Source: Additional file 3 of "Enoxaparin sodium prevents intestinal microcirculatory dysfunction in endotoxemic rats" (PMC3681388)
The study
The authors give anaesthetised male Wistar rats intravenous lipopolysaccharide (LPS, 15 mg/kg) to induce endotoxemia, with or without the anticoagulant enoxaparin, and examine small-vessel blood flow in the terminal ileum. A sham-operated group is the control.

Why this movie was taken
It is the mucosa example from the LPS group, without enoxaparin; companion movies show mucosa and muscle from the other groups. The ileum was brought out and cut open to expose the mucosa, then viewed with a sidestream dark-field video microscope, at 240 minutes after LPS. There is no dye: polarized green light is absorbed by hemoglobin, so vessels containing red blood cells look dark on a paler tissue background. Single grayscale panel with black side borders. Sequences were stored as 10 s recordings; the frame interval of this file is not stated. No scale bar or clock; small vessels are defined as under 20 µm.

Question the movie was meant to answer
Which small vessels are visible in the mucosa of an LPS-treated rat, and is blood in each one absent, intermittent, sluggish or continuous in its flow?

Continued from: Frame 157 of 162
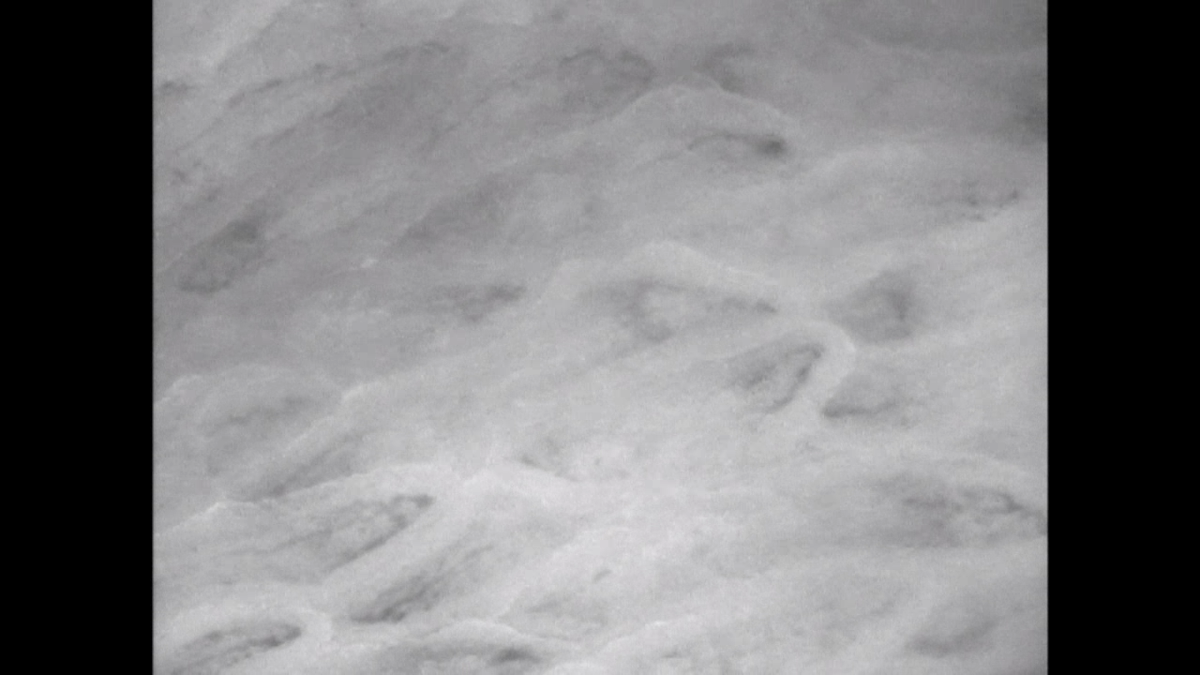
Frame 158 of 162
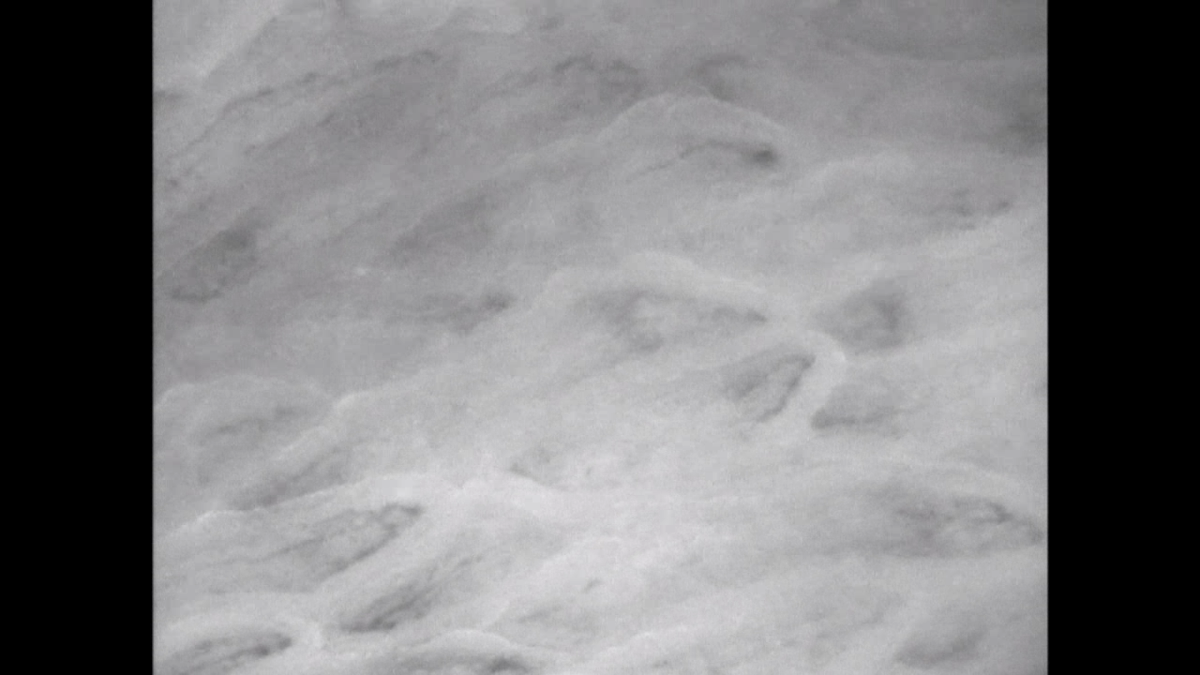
The gut wall jerks back again in this single step, carrying the villi and their red-cell-filled capillaries with it. The cluster, the villus with the dark spot, the leaf-shaped villus and the branched villus move together by similar amounts. This sixth return comes exactly 28 frames after the fifth and closes the excursion that began at about frame 150. Breathing is the likeliest driver, though nothing here records it.

In the lower-left core, the marginal limb turns smoother and more continuous while the upper limb and the lower-right core's vessel soften. The line behind the dark spot can be traced still further back. Red cells closing plasma gaps could do this, but villi changing depth during the jerk explain the mixed changes more simply.

The slow advance of red cells already followed in these limbs would be too small to see in one step. The pale stretches gain no clear vessels.

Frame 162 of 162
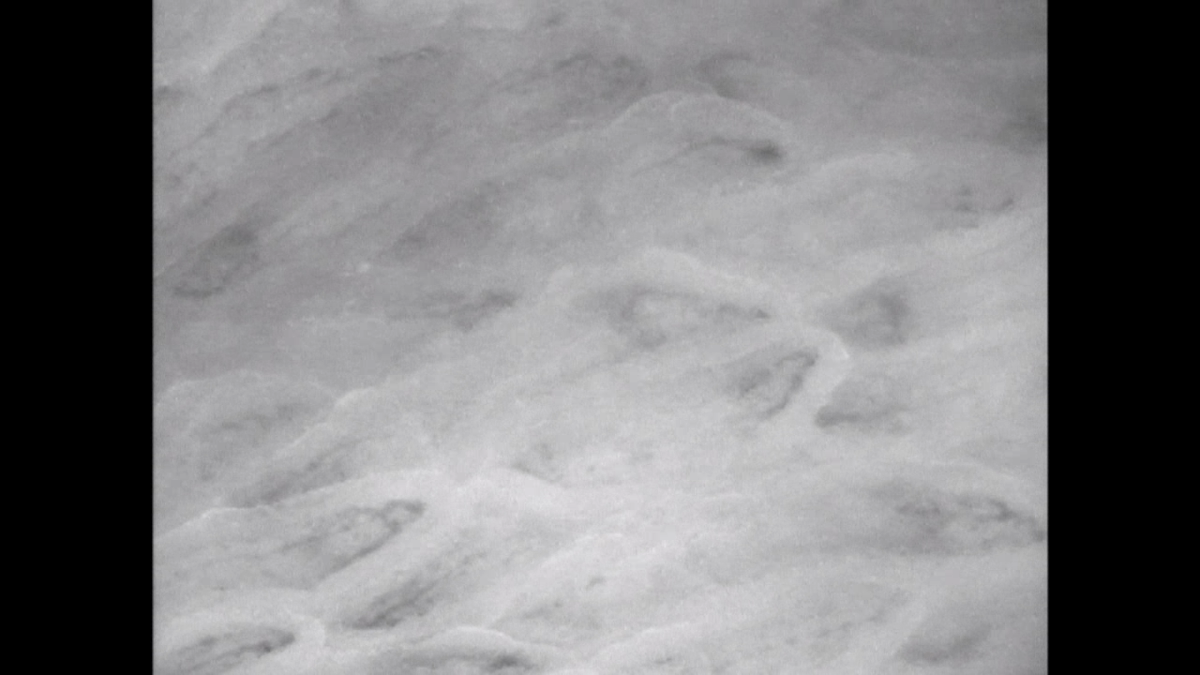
The red cells end the movie in the same villus capillaries where they began, and no vessel visibly empties or fills over these last frames. In the lower-left core of the cluster, the smooth marginal limb becomes beaded again, with a dark tip and middle and a fainter lower end. The mid-limb bead stays in place, as it has throughout, and the line behind the dark spot fades partly and then returns. Four frames are too few to follow cells, and focus is recovering after the jerk.

Across the movie, plasma gaps and clumps were seen travelling along the marginal limb of the lower-left core, the lower-right core's vessel, both limbs of the leaf-shaped villus and the arc leading to the dark spot. Blood in these vessels flows slowly and continuously, without prolonged emptying. The branched villus at the right edge kept its vessels filled, but no direction could be read in it. The pale stretches never gained lasting vessels and could be poorly perfused or out of focus. This field alone cannot say whether LPS or clotting caused the slow flow or the uneven filling.

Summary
Villi of the ileum supply their absorptive epithelium from a capillary net beneath it, fed by an arteriole and drained by a venule. Hemoglobin darkens vessels holding red cells, while the epithelium forms pale rims. From frame 1 to 162, the same arcs and loops kept red cells: the clustered cores, the leaf-shaped villus at lower left, the dark-spot villus and the branched villus at the right edge. None emptied for long, and the pale stretches gained no lasting vessels.

Once wall movement is allowed for, plasma gaps and red-cell clumps travel along several of these vessels: the leaf-shaped villus (frames 1–10, 55–67, 133–149), the lower-left core's marginal limb (74–86, 132–140) and the lower-right core (114–124). The gut wall made six regular excursions, starting near frames 10, 38, 66, 94, 122 and 150 and ending at 18, 46, 74, 102, 130 and 158, probably with breathing.

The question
Largely answered for the main vessels. Flow is slow and continuous in the lower-left core's marginal limb, the lower-right core's vessel, both limbs of the leaf-shaped villus and the arc to the dark spot. Cells move tipward in the two cores and in the basal part of the leaf's upper limb, toward the spot in the arc, and baseward in the leaf's lower limb. Gaps advanced roughly a quarter to most of the followed stretch in about ten frames. "Sluggish" fits by comparison: gaps in a rim vessel of the sham movie moved about four to ten times as far per frame, though some narrow sham capillaries were as slow as these. This assumes equal magnification and frame rate. Very brief stops would not show. The branched villus is undecided. In the pale stretches, absent flow, plasma-only flow and vessels out of focus are all possible.

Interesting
1. Visible vessels covered roughly a third to a half as much of this field as of the sham mucosa, and less than in the enoxaparin mucosa, where rim flow was also fast. That fits LPS reducing perfused capillaries and clotting contributing, but each group is one field, and villi here lie folded and softer in focus. In a similar rat model, mucosal perfused-capillary density was unchanged by endotoxin although bowel flow fell (PMC1750974). Many fields per animal with labelled plasma would test it.

2. The wall cycle repeated every 28 frames, with a faint tremor about every four frames that is probably the pulse. At a heart rate near 390 per minute, as in similar endotoxemic rats (PMC1750974), breathing would be about 55 per minute and the file about 6 to 7 s. Over 10 s it would be 35 per minute with a slow pulse of about 250. The companion mucosa movies cycle every 18 to 20 frames, so this is no fixed recording artefact. Airway and pulse recordings with the original video would settle it.

3. The dark spot at the end of one villus vessel persisted from frame 1 to 162, yet blood drifted toward it along the arc. A vessel turning into depth explains this most simply; a complete plug of stalled cells or clot is less likely, though a side branch could carry the flow away. Confidence is moderate. A focal series and fibrin staining of the same villus would distinguish them.

